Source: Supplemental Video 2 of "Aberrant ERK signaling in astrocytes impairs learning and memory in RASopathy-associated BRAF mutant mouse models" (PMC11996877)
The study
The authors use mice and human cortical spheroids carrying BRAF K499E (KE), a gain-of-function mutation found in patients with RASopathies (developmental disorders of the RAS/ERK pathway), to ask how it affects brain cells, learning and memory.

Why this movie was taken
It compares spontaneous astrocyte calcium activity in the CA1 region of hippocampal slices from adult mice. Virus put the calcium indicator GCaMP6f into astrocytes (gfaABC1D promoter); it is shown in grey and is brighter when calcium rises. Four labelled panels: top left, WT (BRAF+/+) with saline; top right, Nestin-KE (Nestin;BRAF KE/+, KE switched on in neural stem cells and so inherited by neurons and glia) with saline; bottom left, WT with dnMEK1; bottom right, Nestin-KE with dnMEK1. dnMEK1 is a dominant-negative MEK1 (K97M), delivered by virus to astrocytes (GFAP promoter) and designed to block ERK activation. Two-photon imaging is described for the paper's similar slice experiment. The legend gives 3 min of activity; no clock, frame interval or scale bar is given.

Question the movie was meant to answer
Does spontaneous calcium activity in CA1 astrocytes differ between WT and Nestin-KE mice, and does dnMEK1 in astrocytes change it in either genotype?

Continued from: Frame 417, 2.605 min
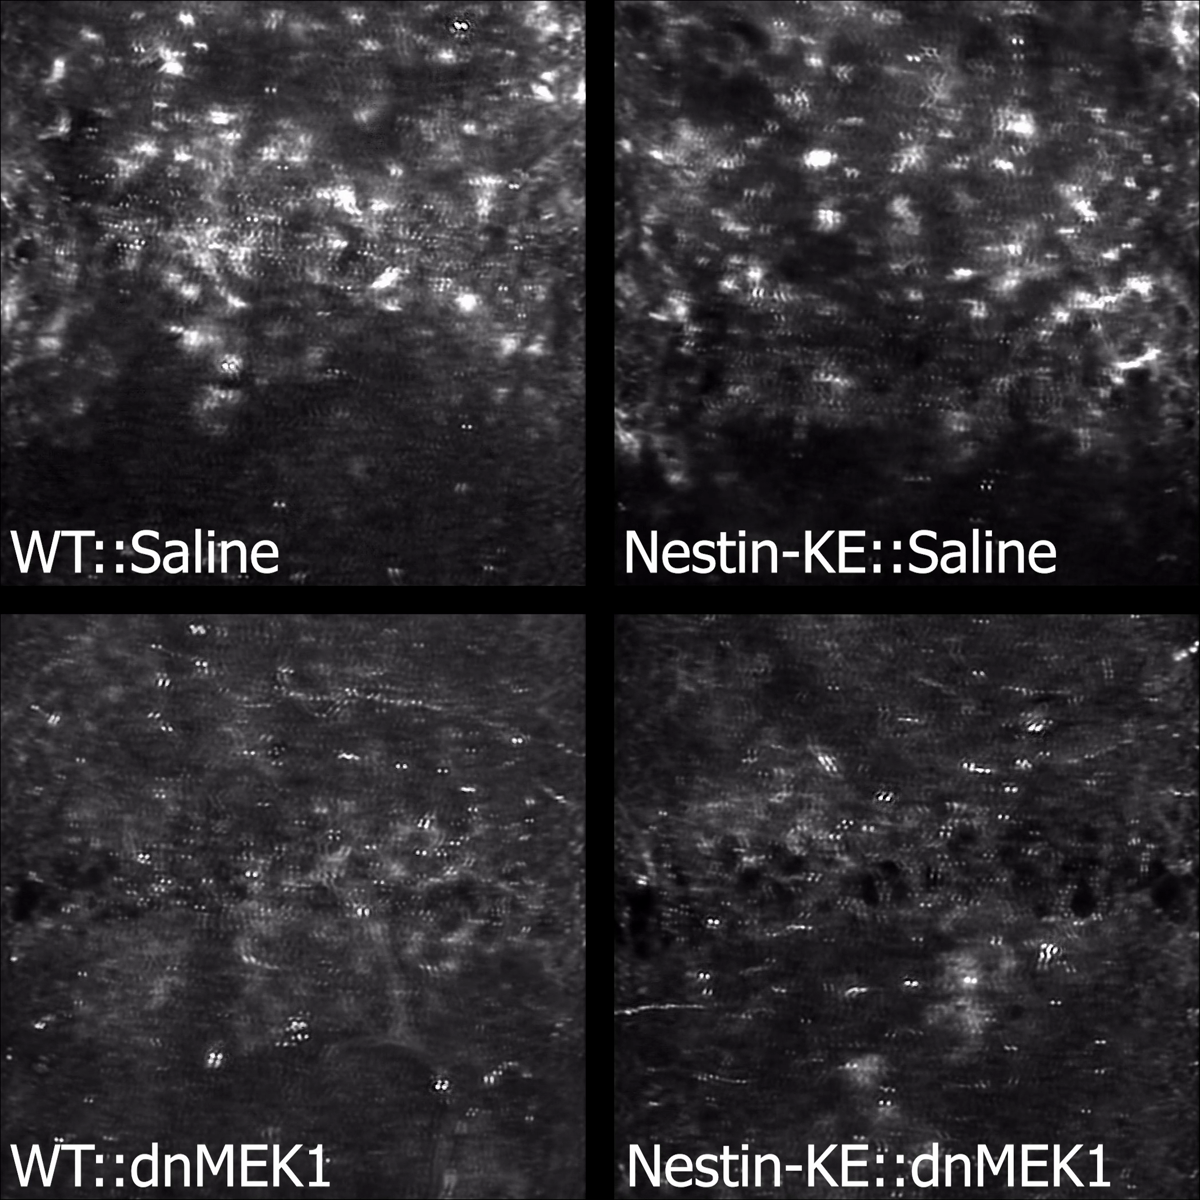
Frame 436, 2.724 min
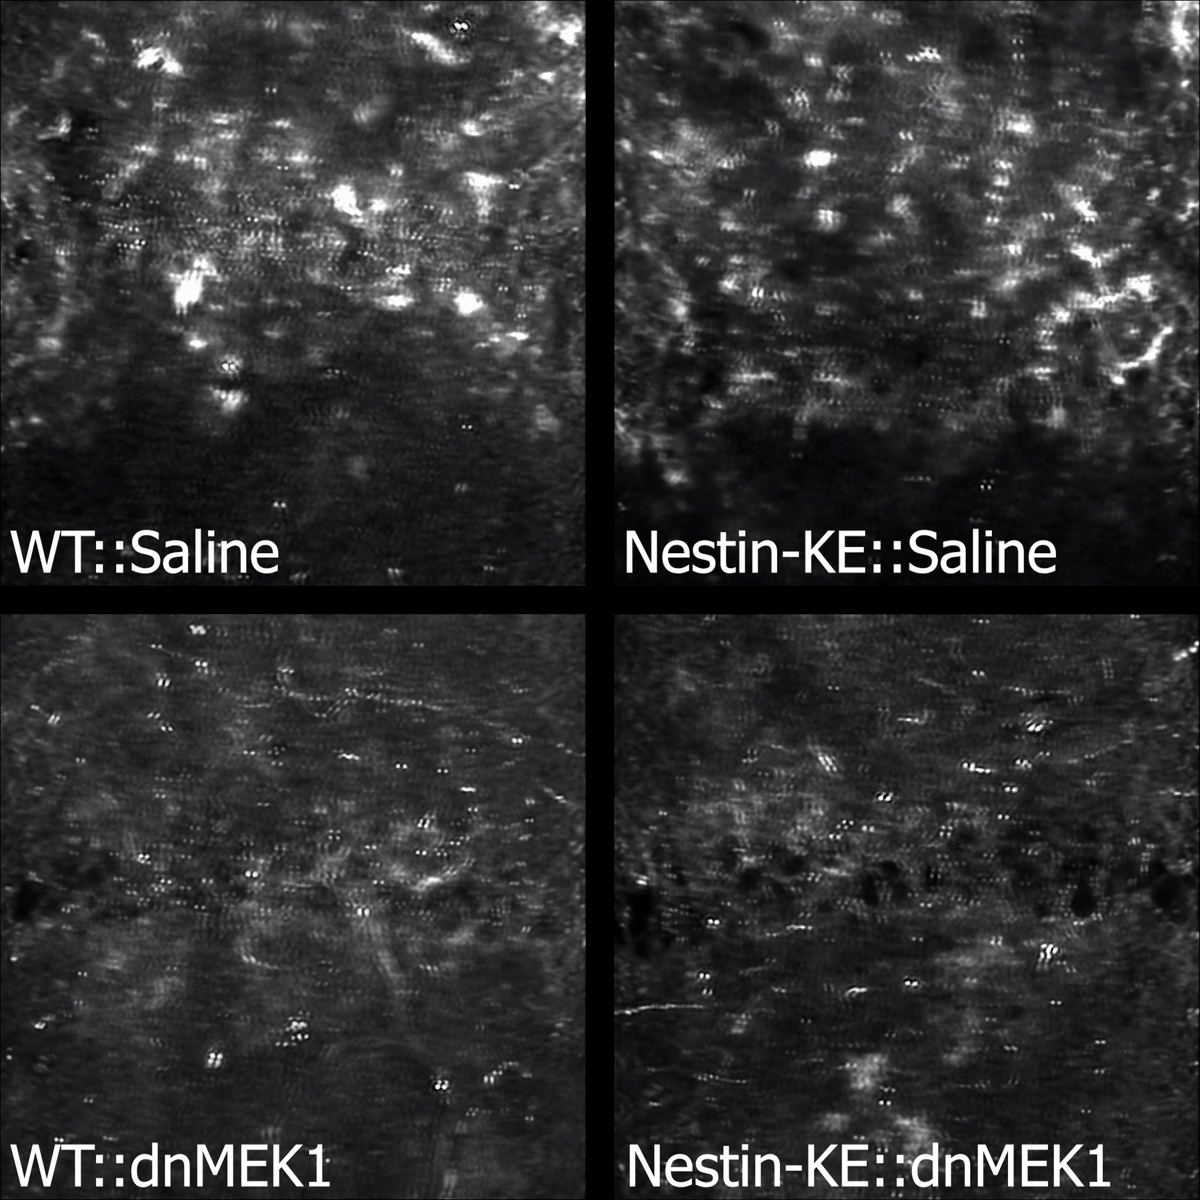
Calcium release in Nestin-KE with dnMEK1 now appears to pass between neighbouring territories. The two-lobed arbor peaks in the first 2 s and clears to haze over the next 5 s, while the smaller site beside it strengthens and another patch lights up farther from the pyramidal layer. This order could reflect ATP or gap-junction signalling, but the smaller site was already active, so staggered independent events are possible. Either way, dnMEK1 leaves multi-site activity intact here. WT with dnMEK1 also becomes more active: a long straight process running away from the pyramidal layer brightens by about half within 5 s, and the curved site beside a pyramidal cell body starts to rise again. The straight process is probably an astrocyte branch, though an off-target dendrite cannot be excluded.

WT with saline restarts along its border. A compact site in the dim region rises at about 2 s and then slowly fades, while a spot above it, the core of the star-like arbor, ignites by about 3 s and extends short processes until the end. The curved process beside that arbor has cleared and the elongated site has broken into small remnants.

In Nestin-KE with saline, the lower arc lengthens around the ring and the upper branches stay bright, which fits release spreading along connected processes. A neighbour of the faded compact cell stays high.

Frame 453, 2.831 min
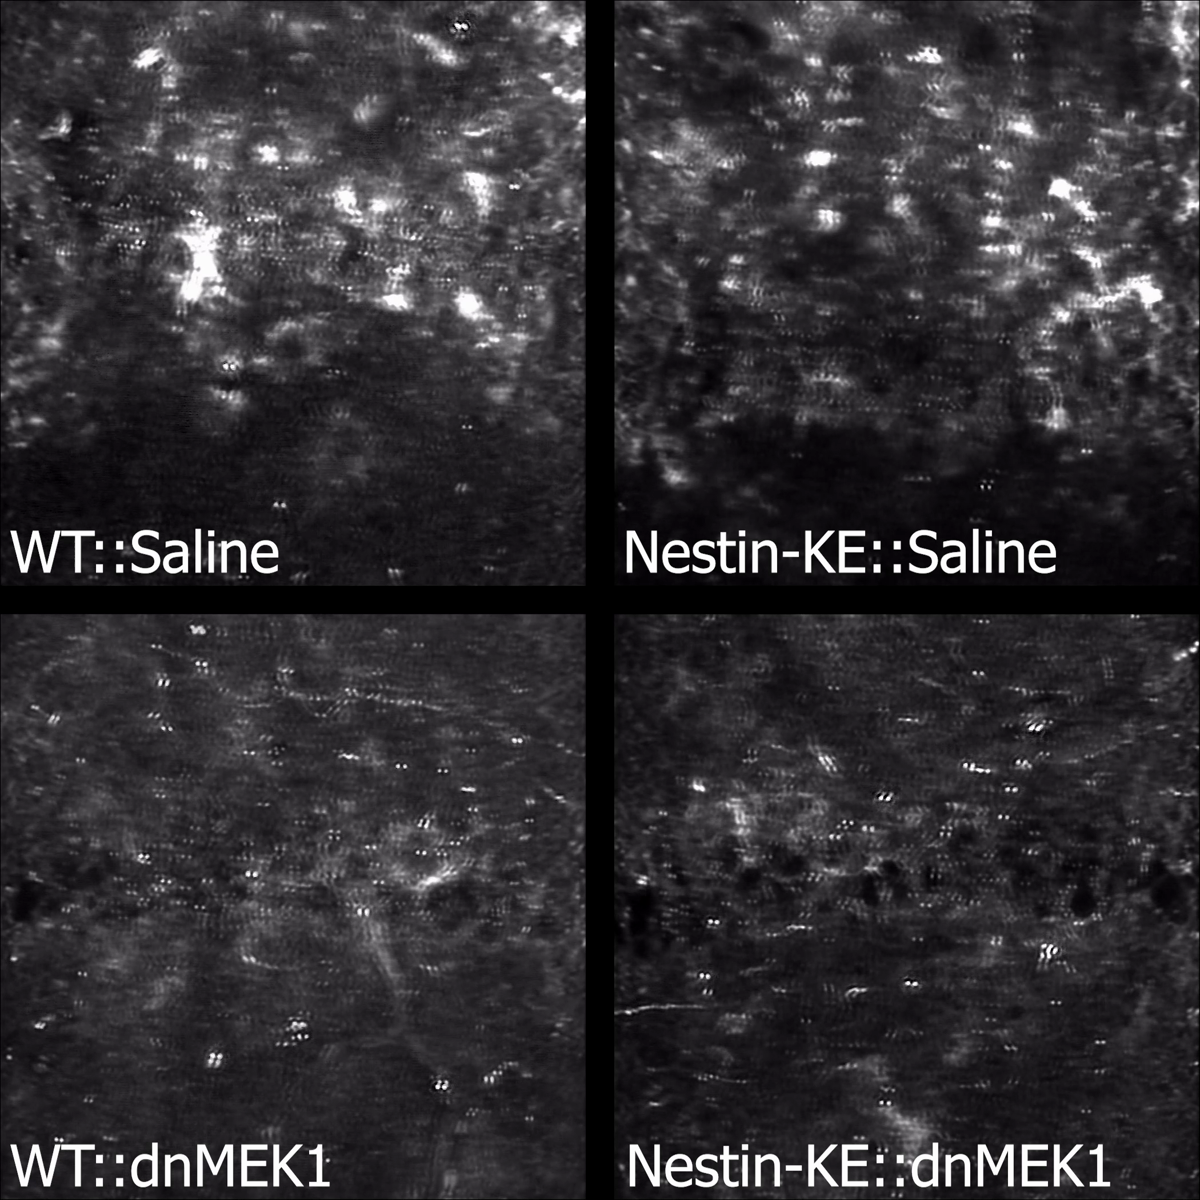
Calcium release in the WT saline border cell again invades much of the arbor it filled about 20 s ago. Over about 6 s, GCaMP6f signal climbs steadily from the bright core into an upward extension, then into short branches at its far end, while the core stays high. This directed growth, repeated along the same route, fits store release recruiting successive stretches of one astrocyte, though a touching neighbour could contribute. The compact site below it in the dim region clears within about 3 s, and faint arcs appear nearby.

In Nestin-KE with saline, the lower arc of the ring collapses while the upper process stays bright and strengthens at its outer end, again showing separate clearance in adjoining subregions. A compact site above it switches on in the second half and stays bright to the end.

Nestin-KE with dnMEK1 shifts activity across its probable pyramidal layer: a short vertical process and a small spot rise above it as most of the two-lobed arbor fades. The distance between these sites favours independent events. In WT with dnMEK1 the straight process below the pyramidal layer stays bright, and the curved site beside the cell body strengthens to about its highest level of the movie so far, so this slice is not silent.

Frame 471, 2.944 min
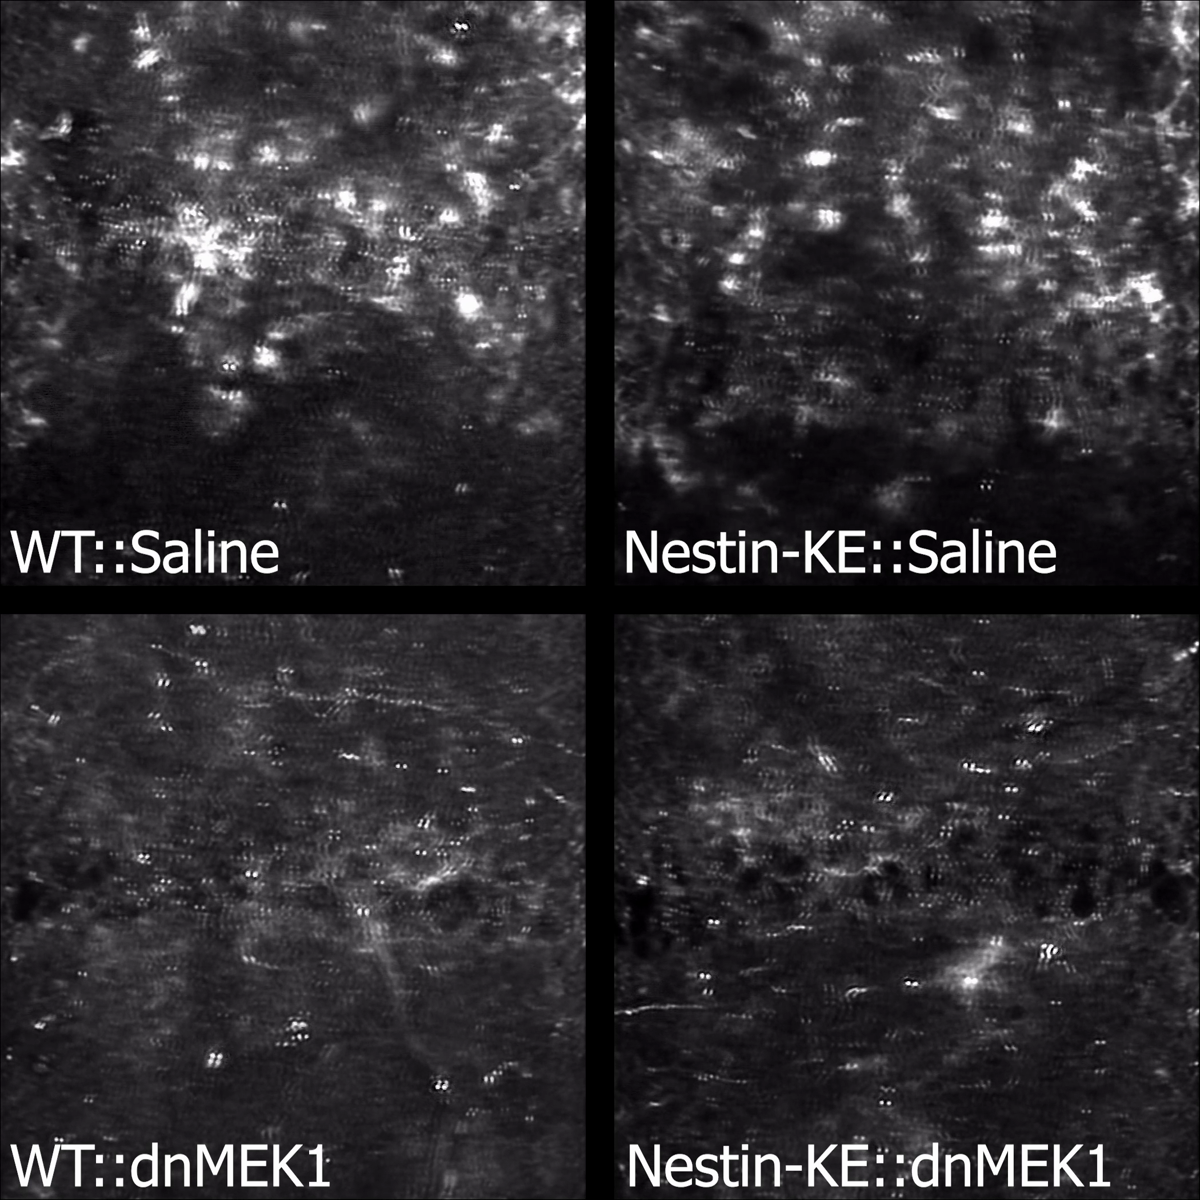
Calcium in the WT saline border cell now fills a radiating arbor as its original core clears. Over about 7 s, GCaMP6f signal spreads from the upward extension into short branches on several sides, giving a star-like outline typical of an astrocyte, while the lower core shrinks to a narrow stub. The same sequence of core, arms, then fading core occurred about 20 s before, which supports release travelling through one cell with the earliest site recovering first. A compact site in the dim region rises within about 1 s, peaks about 4 s in and starts to fade.

In Nestin-KE with saline, a short chain of spots lights up away from the ring, along the edge of the dark area where a similar chain fired earlier, while the upper process dims except at its bright outer end. The compact site above it breaks into dimmer branches.

Nestin-KE with dnMEK1 produces a strong event below its probable pyramidal layer: signal starts at the end nearer the layer, extends away over 3-4 s and brightens at the far end. Directed spread therefore survives dnMEK1 here. The earlier process above the layer fades to haze. WT with dnMEK1 holds its curved site and straight process bright with little change.

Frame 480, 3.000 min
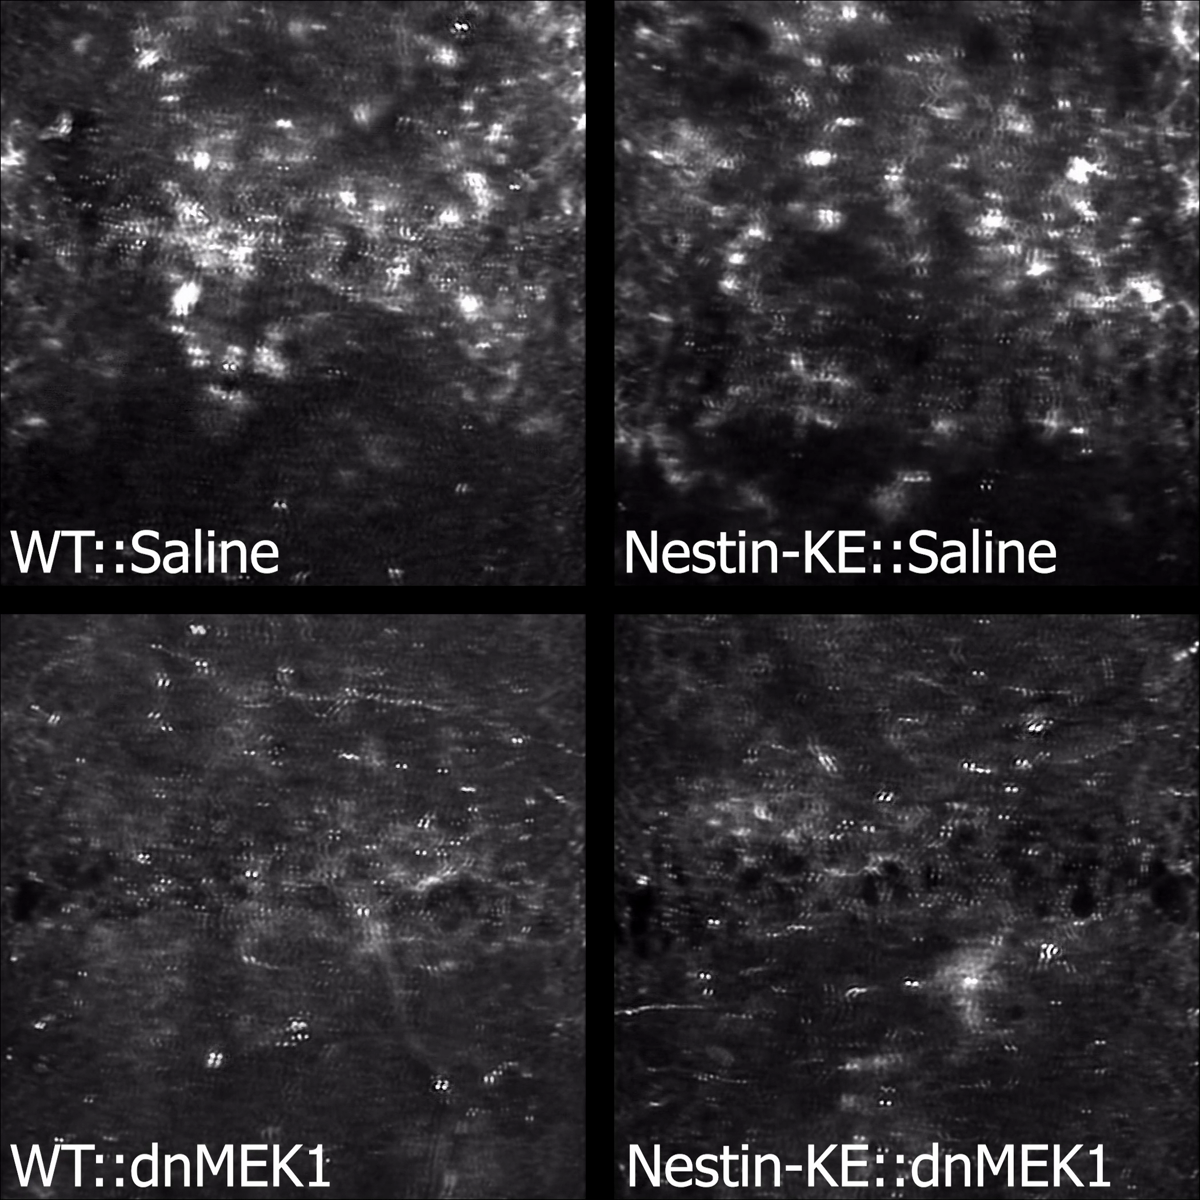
Calcium in the WT saline border cell returns to where its event began. As the star-shaped arbor dims, GCaMP6f in the narrow stub, which had only partly cleared, climbs into a bright elongated body, and small spots below it light up toward the fading compact site. The core can therefore fire again before full recovery, which fits partly refilled stores or renewed synaptic drive.

In Nestin-KE with saline, the site that had broken into branches relights as a compact spot, and several sites rise near the dim lower region. In Nestin-KE with dnMEK1, the end nearer the pyramidal layer dims while signal extends farther away, continuing the directed spread. WT with dnMEK1 barely changes.

Across the 3 min, GCaMP6f stood clearly above baseline in about 8% of each saline field on average, against about 1% in WT and 2% in Nestin-KE with dnMEK1. The two saline slices match in absolute brightness change, but rises that at least doubled baseline covered 1.8% of WT and 2.7% of Nestin-KE, a modest excess in the mutant. One field per condition, with different tissue layers in view and an unknown display scale, cannot separate a genotype or dnMEK1 effect from sampling.

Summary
CA1 astrocytes raise calcium in branches and cell bodies, then clear it, mostly on independent schedules. Release from IP3-gated stores and reuptake would explain this, and calcium entry may contribute, but the movie tests neither. In Nestin-KE with saline, a right-edge territory passed signal from spot to branches (0.319 min), refired at the same spot by 0.539 min, and was active again at 0.683, 1.503 and 2.605 min. One astrocyte filled a fan of processes at 0.683 min. WT with saline did much the same: a lobed cluster rose at 1.052 min, several border sites at 2.004 min, and one border cell filled a star-shaped arbor twice, around 2.5 and 2.9 min, before its core relit at 3.000 min. With dnMEK1, events were sparser. WT had branched sites at 0.539 and 1.328 min, a refiring process at 2.198 min and a long straight process from 2.724 min. Nestin-KE had compact events at 0.683-0.846 min, a lobed cluster lasting over 10 s (1.503-1.729 min) and broader events at 2.355, 2.605 and 2.944-3.000 min.

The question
The movie answers this partly. The dnMEK1 difference is large: calcium was clearly raised in about 8% of each saline field on average, but in 1.3% of WT and 2.0% of Nestin-KE with dnMEK1, with about one third and one half as many events. The genotype difference is modest. Absolute changes were nearly equal (8.1% of WT, 8.5% of Nestin-KE), but rises that at least doubled baseline covered 1.8% of WT and 2.7% of Nestin-KE, and Nestin-KE was ahead by this measure in every interval. The lower Nestin-KE baseline and unknown display scale could produce part of that. The pattern is consistent with raised activity in Nestin-KE and with dnMEK1 lowering it, in WT too, but not abolishing it. In two companion movies, where KE was introduced by injection, KE control fields also exceeded WT, and dnMEK1 fields were again quieter than saline. However, a WT field given a Tomato control was as quiet as the WT dnMEK1 field in the companion dnMEK1 movie. Field sampling or the extra virus could therefore account for much of the dnMEK1 effect, and saline does not control for it. Each condition is one field, and the dnMEK1 fields show different layers. Frames appear averaged over about 2 s, hiding fast events. Counts across many cells and mice are needed.

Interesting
1. With dnMEK1, detected events were fewer but still covered a similar median area in WT and about three quarters of it in Nestin-KE, and some spread through an arbor (Nestin-KE, 2.605 and 2.944-3.000 min). ERK signalling might set how often release starts more than how far it travels. Confidence is low, because dim events escape detection and strong rises were also rare. Test: measure frequency, area and amplitude against a control virus of the same dose, then evoke release with a Gq agonist or IP3 uncaging.

2. The WT saline border cell ran the same sequence twice, about 19 s apart: core, then radiating arms, then a fading core while the arms stayed bright. The Nestin-KE right-edge spot refired after about 15 s, and a WT dnMEK1 process refired too. These may be excitable release sites or active synaptic inputs. The repetition is clear; its cause is not. Test: block action potentials with tetrodotoxin, or delete IP3R2, which in other work reduces microdomain events but spares some evoked ones in fine processes (PMC8533159).

3. A compact Nestin-KE saline astrocyte stayed above half height for about 48 s (roughly 1.79 to 2.60 min). The display is saturated at its plateau, so smaller oscillations could be hidden. Sustained calcium entry or slow extrusion could explain it. Confidence is good for the duration and low for any link to the mutation, since WT cells also had long events. Test: compare durations across cells, remove external calcium, block store-operated entry, or boost plasma-membrane pumping.

